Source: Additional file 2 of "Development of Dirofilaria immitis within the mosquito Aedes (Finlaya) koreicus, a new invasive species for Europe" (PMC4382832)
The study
The authors fed laboratory-reared Aedes koreicus mosquitoes, from a colony started with larvae collected in north-eastern Italy, on blood from a naturally infected dog through an artificial feeder (about 3000 Dirofilaria immitis microfilariae per ml). Mosquitoes killed on scheduled days, or found dead, were divided into head, thorax and abdomen, dissected in phosphate buffered saline and searched for parasite larvae under the microscope.

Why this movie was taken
It is one of a set of movies of the living larval stages, one per stage. The caption labels this one as second-stage larvae (L2) in the mosquito abdomen. It appears to be unstained transmitted-light microscopy of a dissected preparation, in a single panel; there is no fluorescent marker, and the colour is not a reporter. Day after infection, magnification, frame interval and scale are not given for this movie, and no clock or scale bar is visible in the two frames seen. The identification rests on the file number and caption; no label in the frames confirms the stage or body part.

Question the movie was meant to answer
What do larvae of this stage look like in the dissected mosquito, and what, if anything, do they do?

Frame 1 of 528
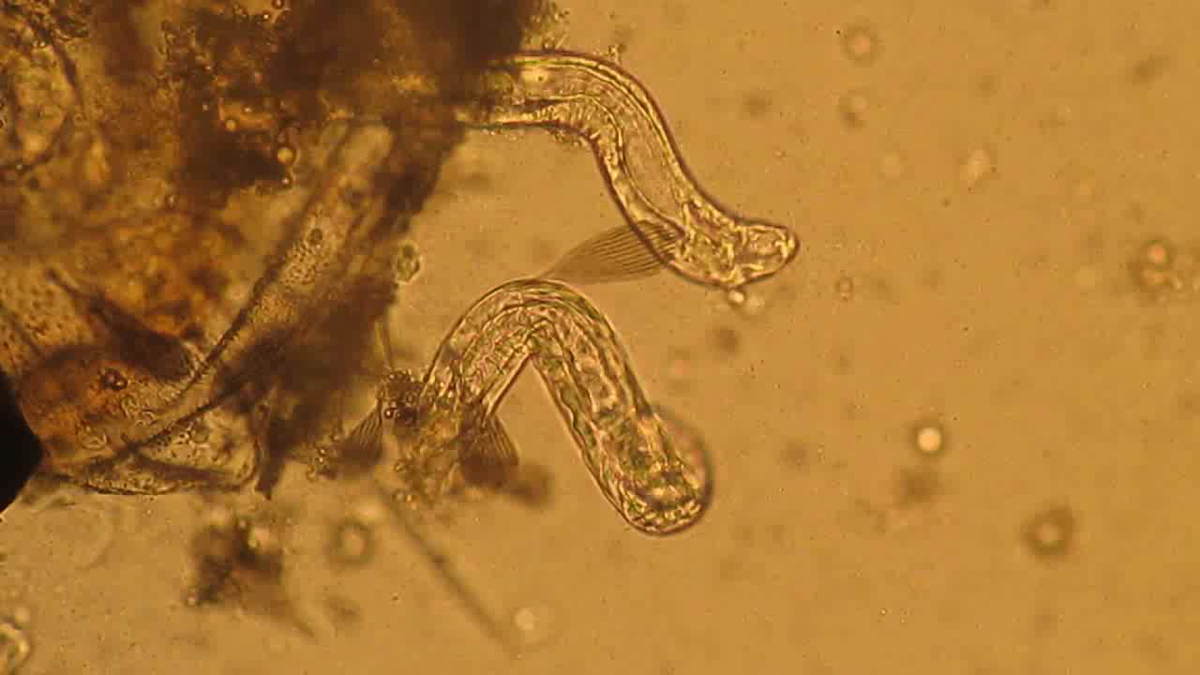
Two stout *Dirofilaria immitis* larvae appear to project from torn mosquito tissue into the saline, freed at least in part by dissection. In the upper one, a smooth cuticle encloses a body wall and a long inner tube, probably the developing gut. The tube runs toward a step in the outline that carries a small bright bead, and beyond it the body narrows to a short rounded cone. That would suit an anus, perhaps with its plug, and a tail, although a particle could look the same. The lower body is bent sharply, with coarser, granular contents. A second, blurred outline beside its blunt end suggests that the last stretch tilts out of the focal plane, so the true tip may be hidden. It is probably a second larva or another stretch of one, though its attachment is hidden. Ribbed, fan-shaped mosquito scales and finely stippled cuticle identify the host debris.

In susceptible mosquitoes, microfilariae swallowed with blood leave the midgut for the Malpighian tubules, the excretory organs of the abdomen. They develop inside the tubule cells, shortening into thick "sausage" larvae, then moult to L2 and grow in the tubule lumen. After a second moult, infective L3 break out and travel through the haemocoel to the head and proboscis. The L2 is brief, about two to three days at 23-27 °C (PMC7724712), and an abstract on the same mosquito and parasite reports finding it only once, as eight larvae on day 13 (PMC4094323). Finding L2 would therefore mean that *Ae. koreicus* supports development beyond simple survival of ingested microfilariae.

The intact outlines and curved postures fit living, flexible worms, but one frame cannot establish movement. The stage rests on the caption, and no tubule wall can be securely recognised around either larva.

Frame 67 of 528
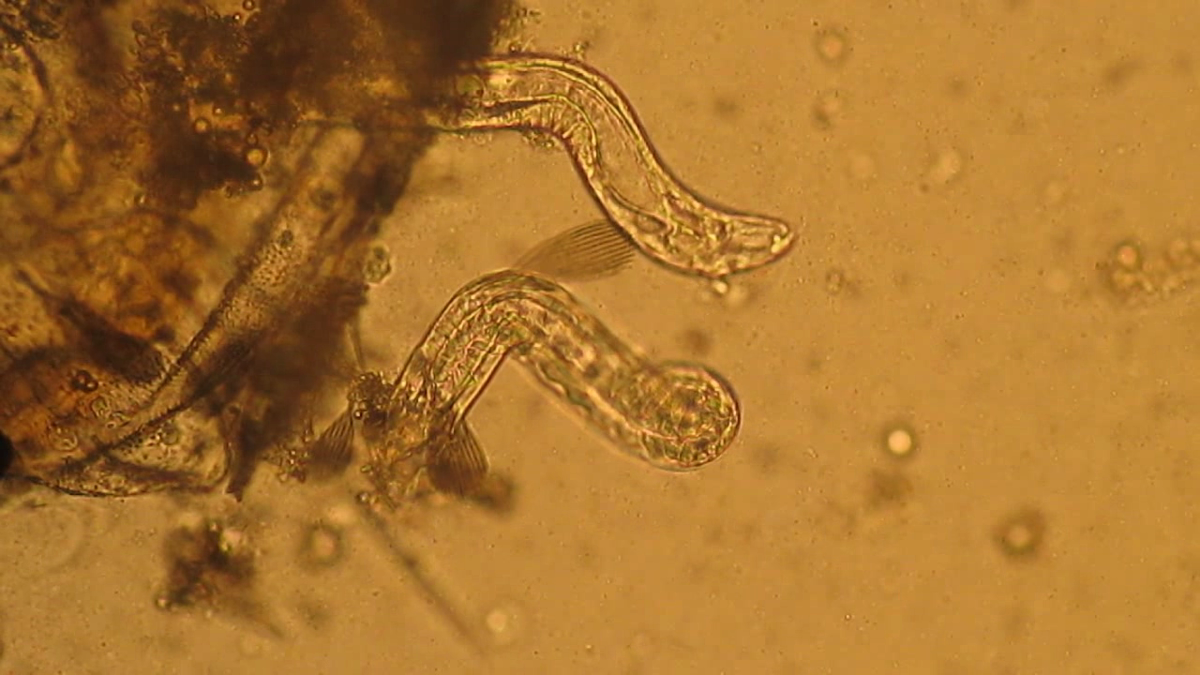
Both exposed larval stretches are now moving under their own power, which shows the worm or worms are alive. After an almost still start, the lower body opens its sharp bend and swings its blunt end outward and toward the upper one, while the upper body straightens near its tip and reaches a little farther from the tissue. The torn host tissue, scales and suspended particles keep their relative places once the shift of the whole field is discounted, so flow in the saline is a poor explanation.

Nematodes have only lengthwise body-wall muscle. Bending therefore probably comes from contraction along one side, working against pressurised body fluid and a springy cuticle; relaxation lets the bend reopen. The round outline of the lower end probably reflects tilting toward or away from the viewer, not swelling.

The two stretches move over the same period, which would suit one worm or two active ones. With their bases still held in debris, the movement produces bending without clear escape.

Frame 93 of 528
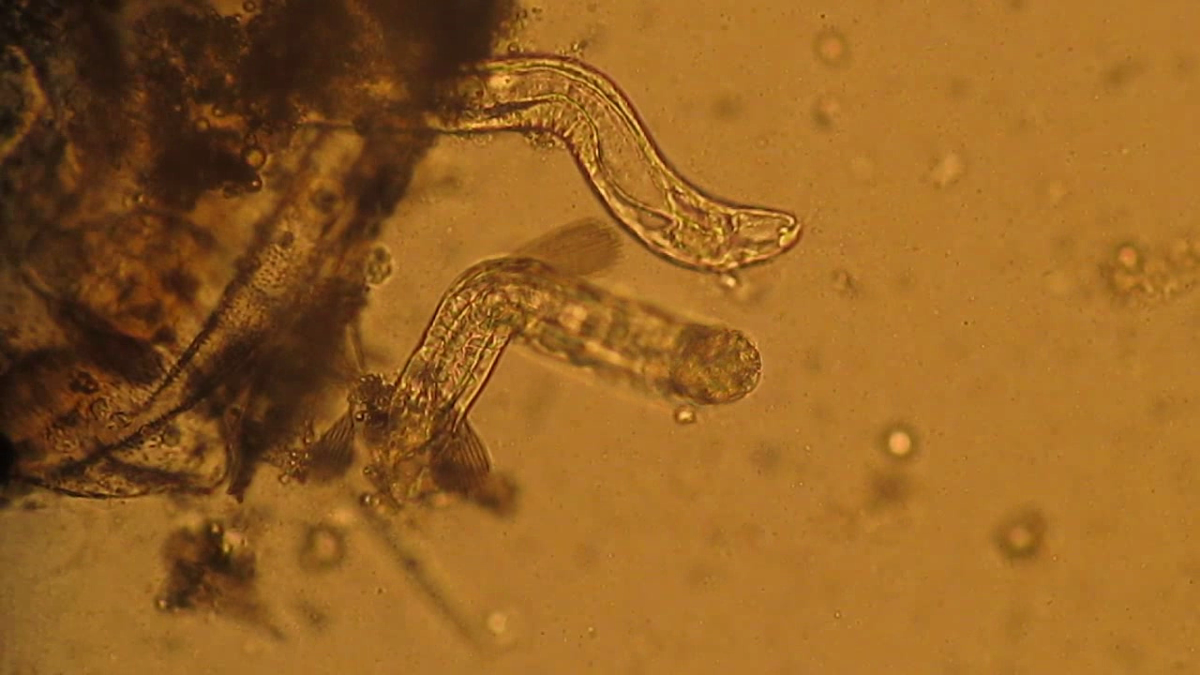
The lower larval stretch keeps bending actively, now partly out of the focal plane. Its blunt end swings farther outward and toward the upper body, slowly at first and faster in the second half of the interval, while its base stays held in debris. The middle of the exposed length blurs while both the base and the dark granular end stay fairly sharp, so the body probably arches out of the focal plane and turns its last part back toward it. The granular cap would then be the end of the body seen nearly along its axis, where light crosses more tissue, and not a new structure.

Muscle on the side facing the upper body is probably shortening, with the bend near the base acting as the pivot. The host scale beside this bend shifts slightly and blurs, perhaps pushed by the worm, while other debris and suspended particles stay put.

The upper larva changes little, raising its tapered tip slightly. The two stretches are therefore moving unequally, which still does not settle whether they are one worm or two.

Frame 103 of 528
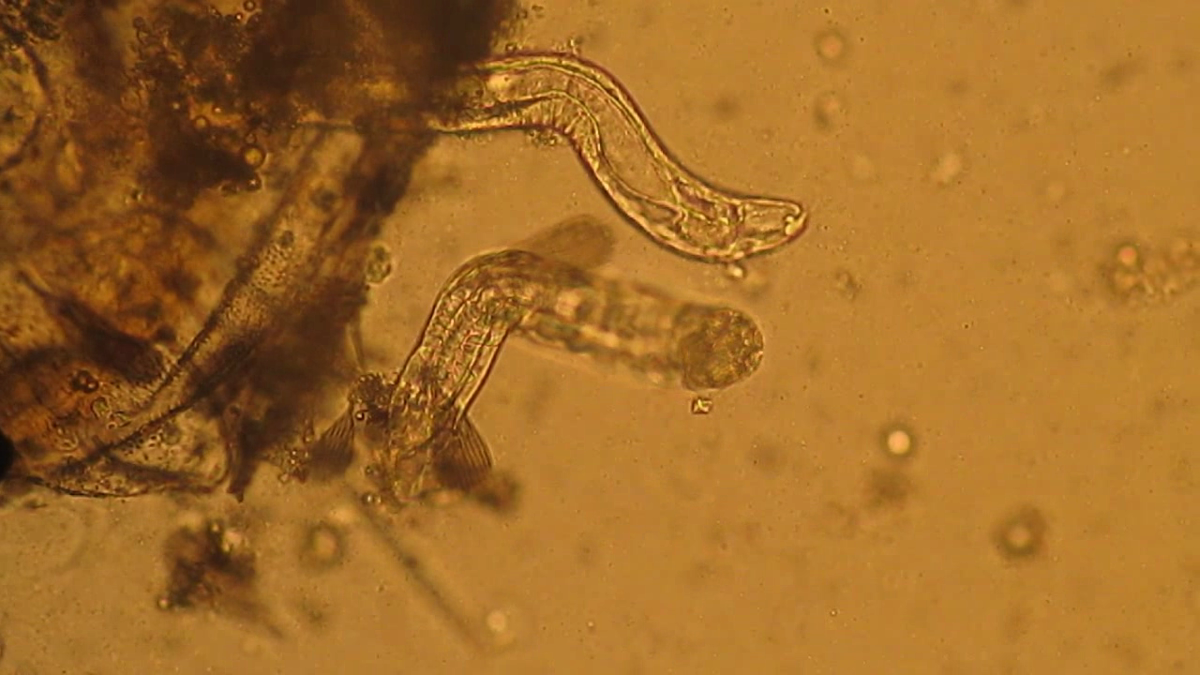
The larvae continue the same bending at a gentler pace. The lower stretch carries its blunt end a little closer to the upper one, and the upper stretch lifts its tapered tip slightly and extends it outward, so both are still active.

The lower body's middle blurs further while its base and granular end stay fairly sharp, so the arch out of the focal plane deepens. Nematode muscle in separate lengthwise fields could produce such a three-dimensional bend. The scale against the bend blurs and shifts again, which supports pushing by the worm.

The bright bead near the upper tip keeps its place on the step in the outline as the tip moves, so it belongs to the worm or is stuck to it. A small particle beside the lower end also shifts while distant ones stay put, probably because it clings to the cuticle or is dragged in nearby fluid. Neither base pulls free, and the host tissue lightens without visibly changing structure, so there is still no sign of escape.

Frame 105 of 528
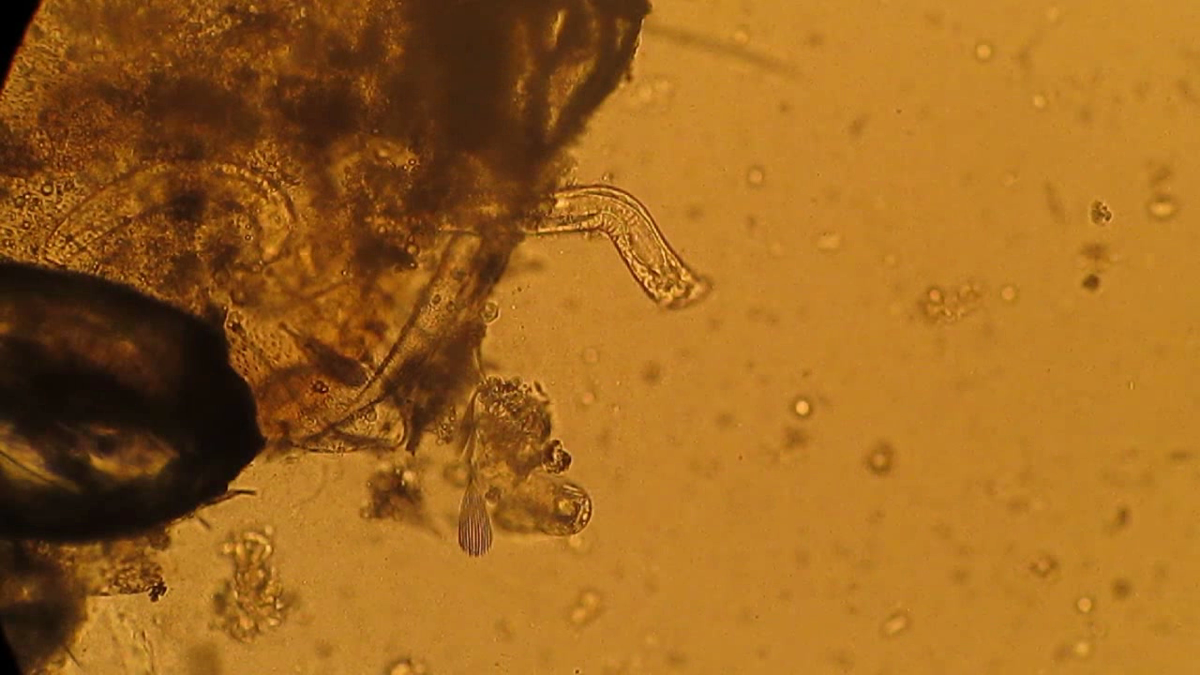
The recording jumps here to a wider view of the same preparation, so the change of posture happened during an unseen gap of unknown length. The upper larva now bends its free end sharply down and away from the tissue, whereas its tip had been lifting, and the terminal cone is blurred, so it also tilts out of the focal plane. The lower larva is folded close to its base: a sharp, rounded outline faces the saline, and a dark, blurred stretch lies tucked beside it, so the outline is probably a tight bend in the body and not its tip. Host cuticle and suspended particles keep the same arrangement, so active bending by the larvae remains the best explanation. A mosquito scale at the lower larva's base has a new orientation, probably pushed by the worm.

Neither larva moves clearly after the jump. Both remain lodged in the host tissue or debris, again without escape. The wider view also shows curved parallel outlines inside that tissue, about as far apart as the exposed larvae are wide. That makes another larva possible, though a Malpighian tubule or folded cuticle could look the same.

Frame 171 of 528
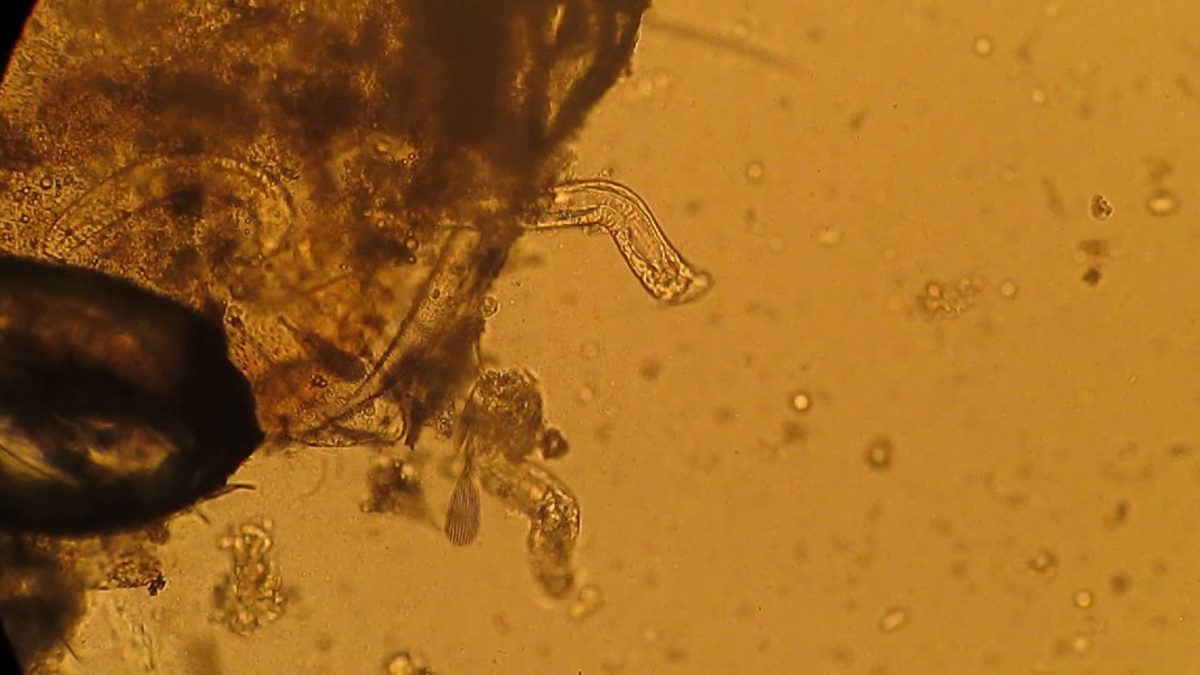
The lower larva unfolds actively, swinging its tucked free end out into the saline. It hardly moves at first. Then a dark, blurred end emerges from beneath the rounded outline beside the debris and sweeps away from the tissue, fastest in the last third of the interval. This supports reading the rounded outline as a tight bend: the worm was folded rather than short. The end stays blurred, so it is still partly out of the focal plane.

The bend probably opens as muscle on its inner side relaxes and the opposite side shortens, helped by cuticle recoil. The attached debris and neighbouring scale shift back and tilt while distant particles hold still, which suggests the worm is tugging on its anchorage.

The upper larva keeps its hooked posture, so activity is local to the lower stretch. The curved outlines inside the host tissue also stay still, giving no sign of another active larva.

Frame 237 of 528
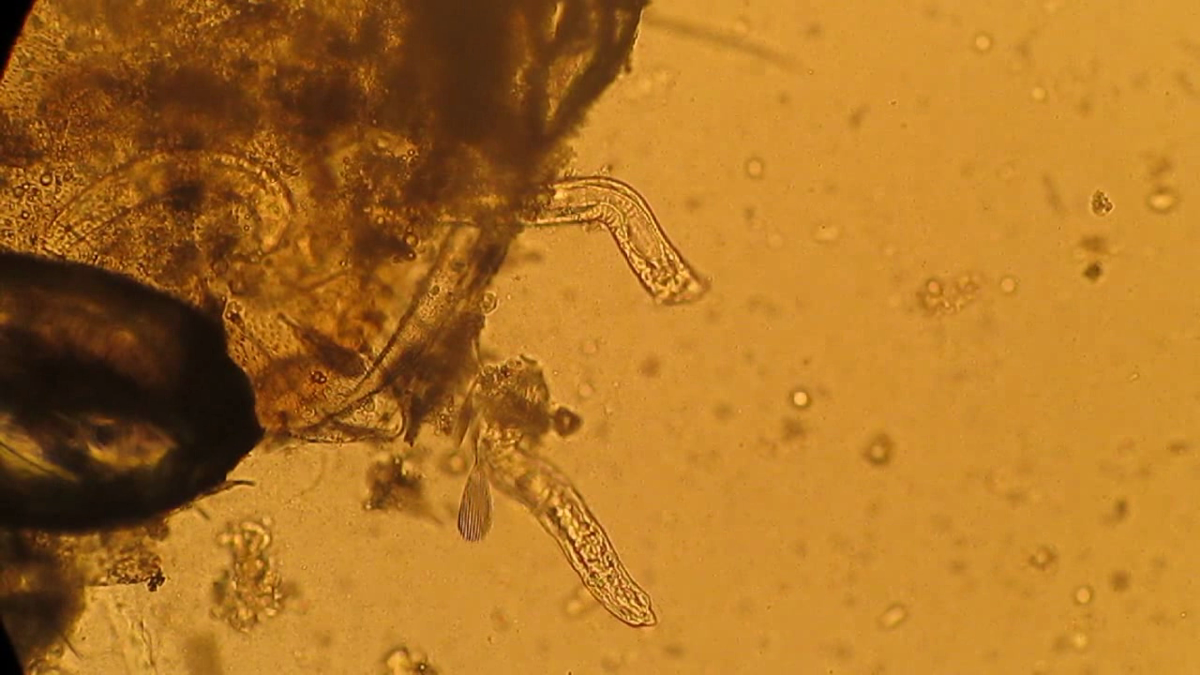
The lower larva finishes unfolding and stretches almost straight into the saline, its end now narrowing to a small, slightly pointed tip set a little to one side. The end first comes back into focus while the bend flattens, then the straightening body swings steadily outward, without the late burst of the previous interval. Its greater visible length therefore reflects unbending and a return to the focal plane, not growth. Relaxation of the shortened side, with body pressure and cuticle recoil, could produce this smooth opening, though opposing muscle may help.

Coarse granules still fill the flattened body almost to its tip. Foreshortening therefore cannot fully explain the granular end noted earlier; the contents may be developing gut and body-wall cells or stored material. The lower larva's head and tail remain indistinguishable.

The outer side of the debris clump tips toward the upper larva by about a third of a body width, and the scale shifts slightly outward, while distant particles hold still. This supports a pull on a yielding anchorage without release. The upper larva keeps its hooked posture.

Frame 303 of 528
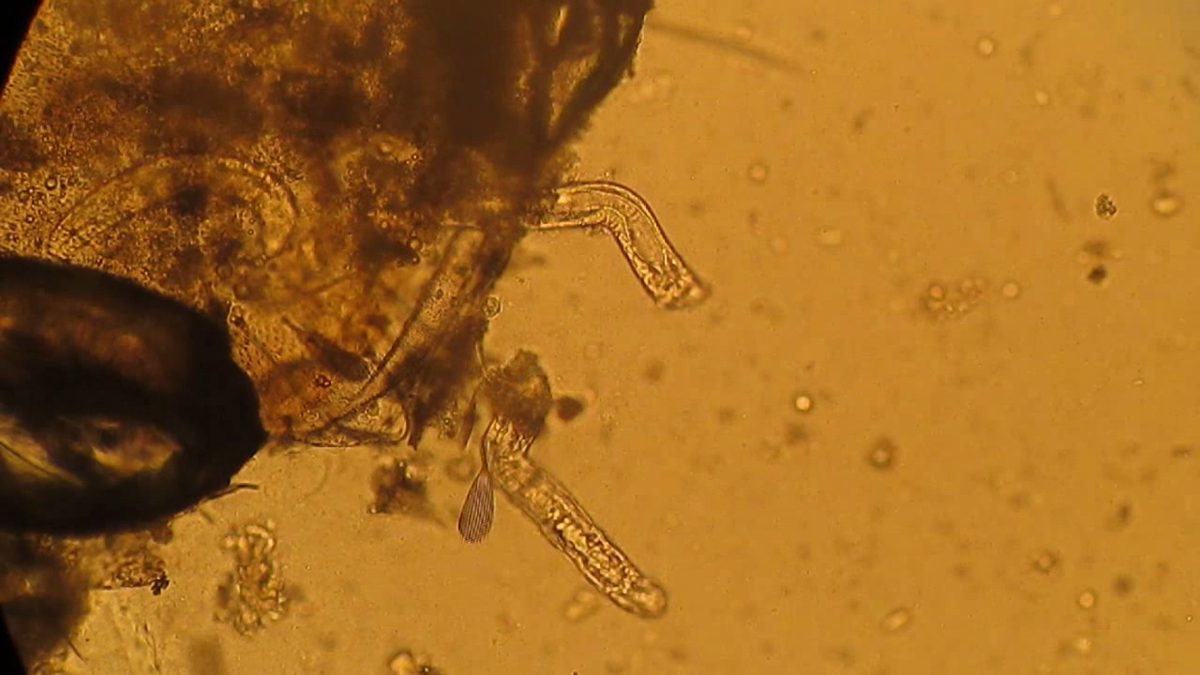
The lower larva slows to a small change of posture: its outer stretch loses its last gentle curve and the tip swings slightly back toward the upper larva, while the remaining bend gathers near the anchored base. The tip first rounds and softens, then the body straightens gradually. Meanwhile the base comes into sharper focus, so the worm is probably rolling or tilting about its anchorage. Low, uneven muscle tone along the body, with cuticle recoil, could produce this slow adjustment.

The tip's change from slender to blunt over such a short time is better explained by orientation than by remodelling, so its outline is a poor guide to head or tail. The granules stay spread along the straightened body and do not visibly flow.

The debris clump at the base tilts with the worm while distant particles hold still, so the attachment is flexible but unbroken. The upper larva keeps its hook, and the curved outlines inside the host tissue remain still.

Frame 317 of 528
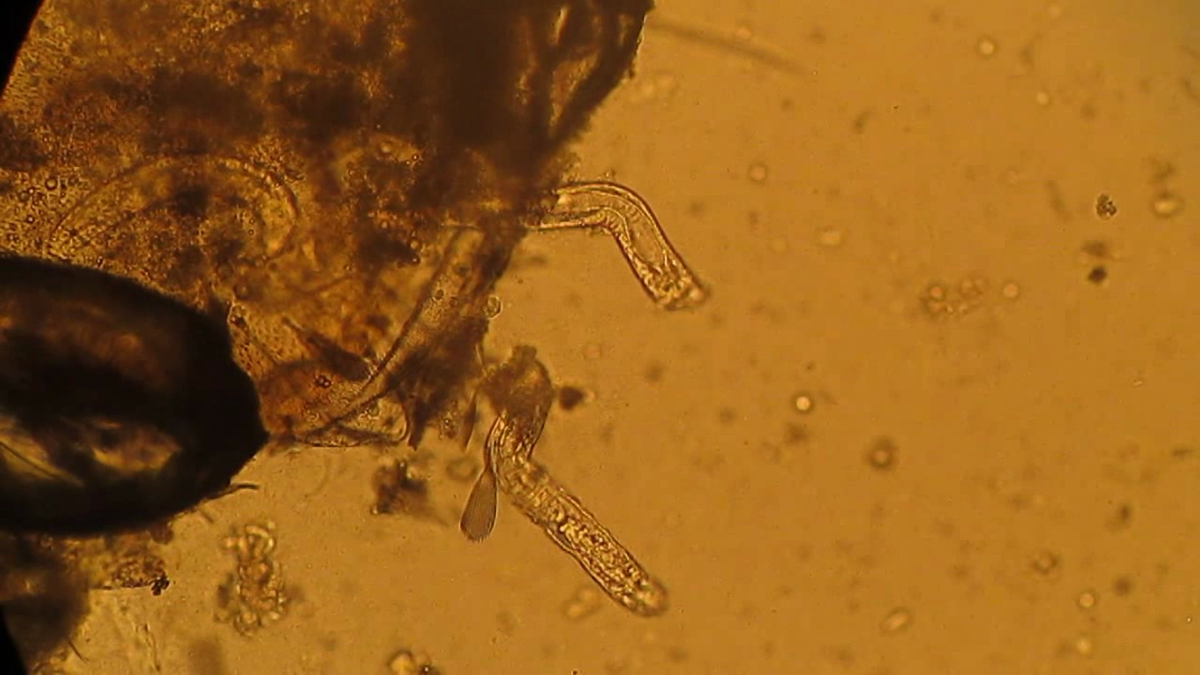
The lower larva makes only a small adjustment, concentrated where its body enters the debris clump. The stretch beside the clump becomes more exposed and the bend there more distinct, while the outer body stays almost straight and its tip barely moves. The host scale at the bend tilts and loses its sharp ribs, and the clump and the dark particle beside it shift slightly, while distant particles hold still. The worm is therefore probably rolling or flexing about its anchorage. Weak, local muscle contraction could do this, although slow recoil of the attached debris after the earlier swing is also possible.

The granules appear slightly rearranged, as expected if a rolling body shows a different side, with no clear flow that would indicate gut movement. The upper larva keeps its hook and the curved outlines in the host tissue stay still. This looks like a lull after the large unfolding, with the anchorage still unbroken; it is too short to suggest that either worm is failing.

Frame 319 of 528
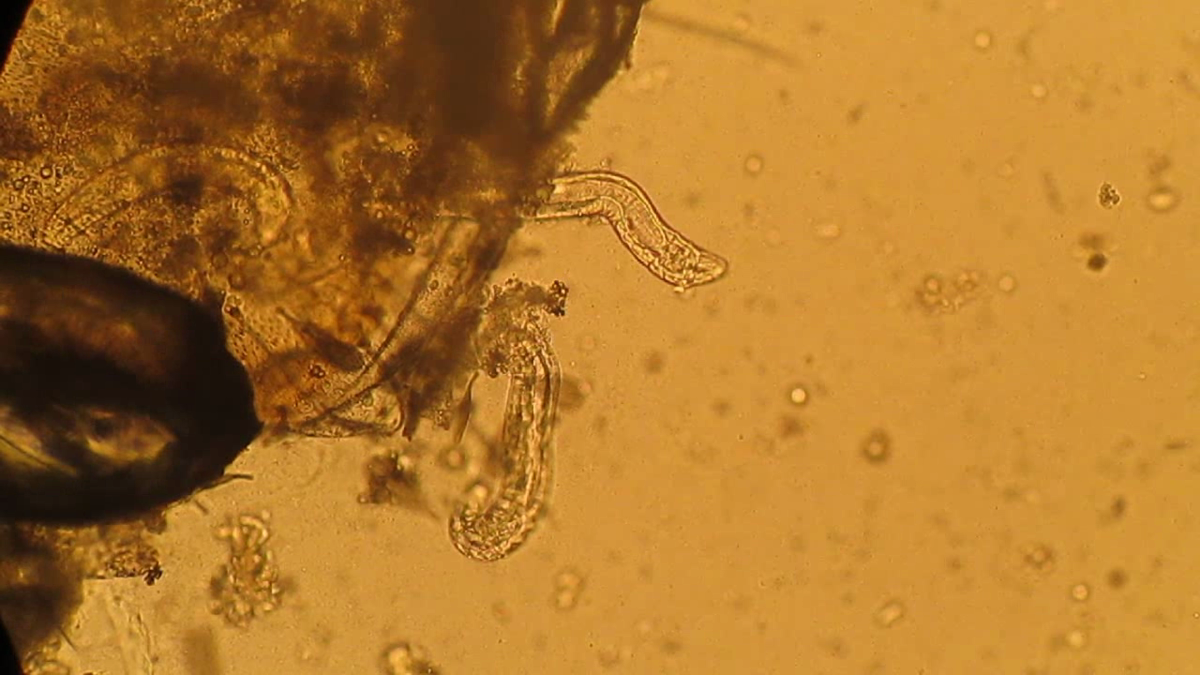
The recording jumps again here, so both larvae changed posture during an unseen gap of unknown length and the speed is unknown. The lower larva has turned from nearly straight to hooked, its far end curled back toward the host tissue, while the upper one has partly opened its hook and lifted its tapered tip. Distant particles and host cuticle keep their arrangement, so active bending remains the best explanation, and the earlier quiet spell was a lull in living worms.

The lower larva's debris clump and the neck of worm beside it have moved more than a body width toward the upper larva, so this anchorage is loose and much of the debris may simply be stuck to the worm. Neither larva is clearly free. The scale at the bend is no longer recognisable there; a blurred body beside the worm may be it, displaced.

The upper tip again shows a step with a bright bead before a narrow cone, as it did before the first jump. A bead that keeps this place is probably part of the worm, and would fit an anus with its plug in front of a tail. *D. immitis* loses the anal plug at the moult to L3 (PMC7724712), so that reading, if right, would point to an earlier stage. Neither larva moves clearly after the jump.

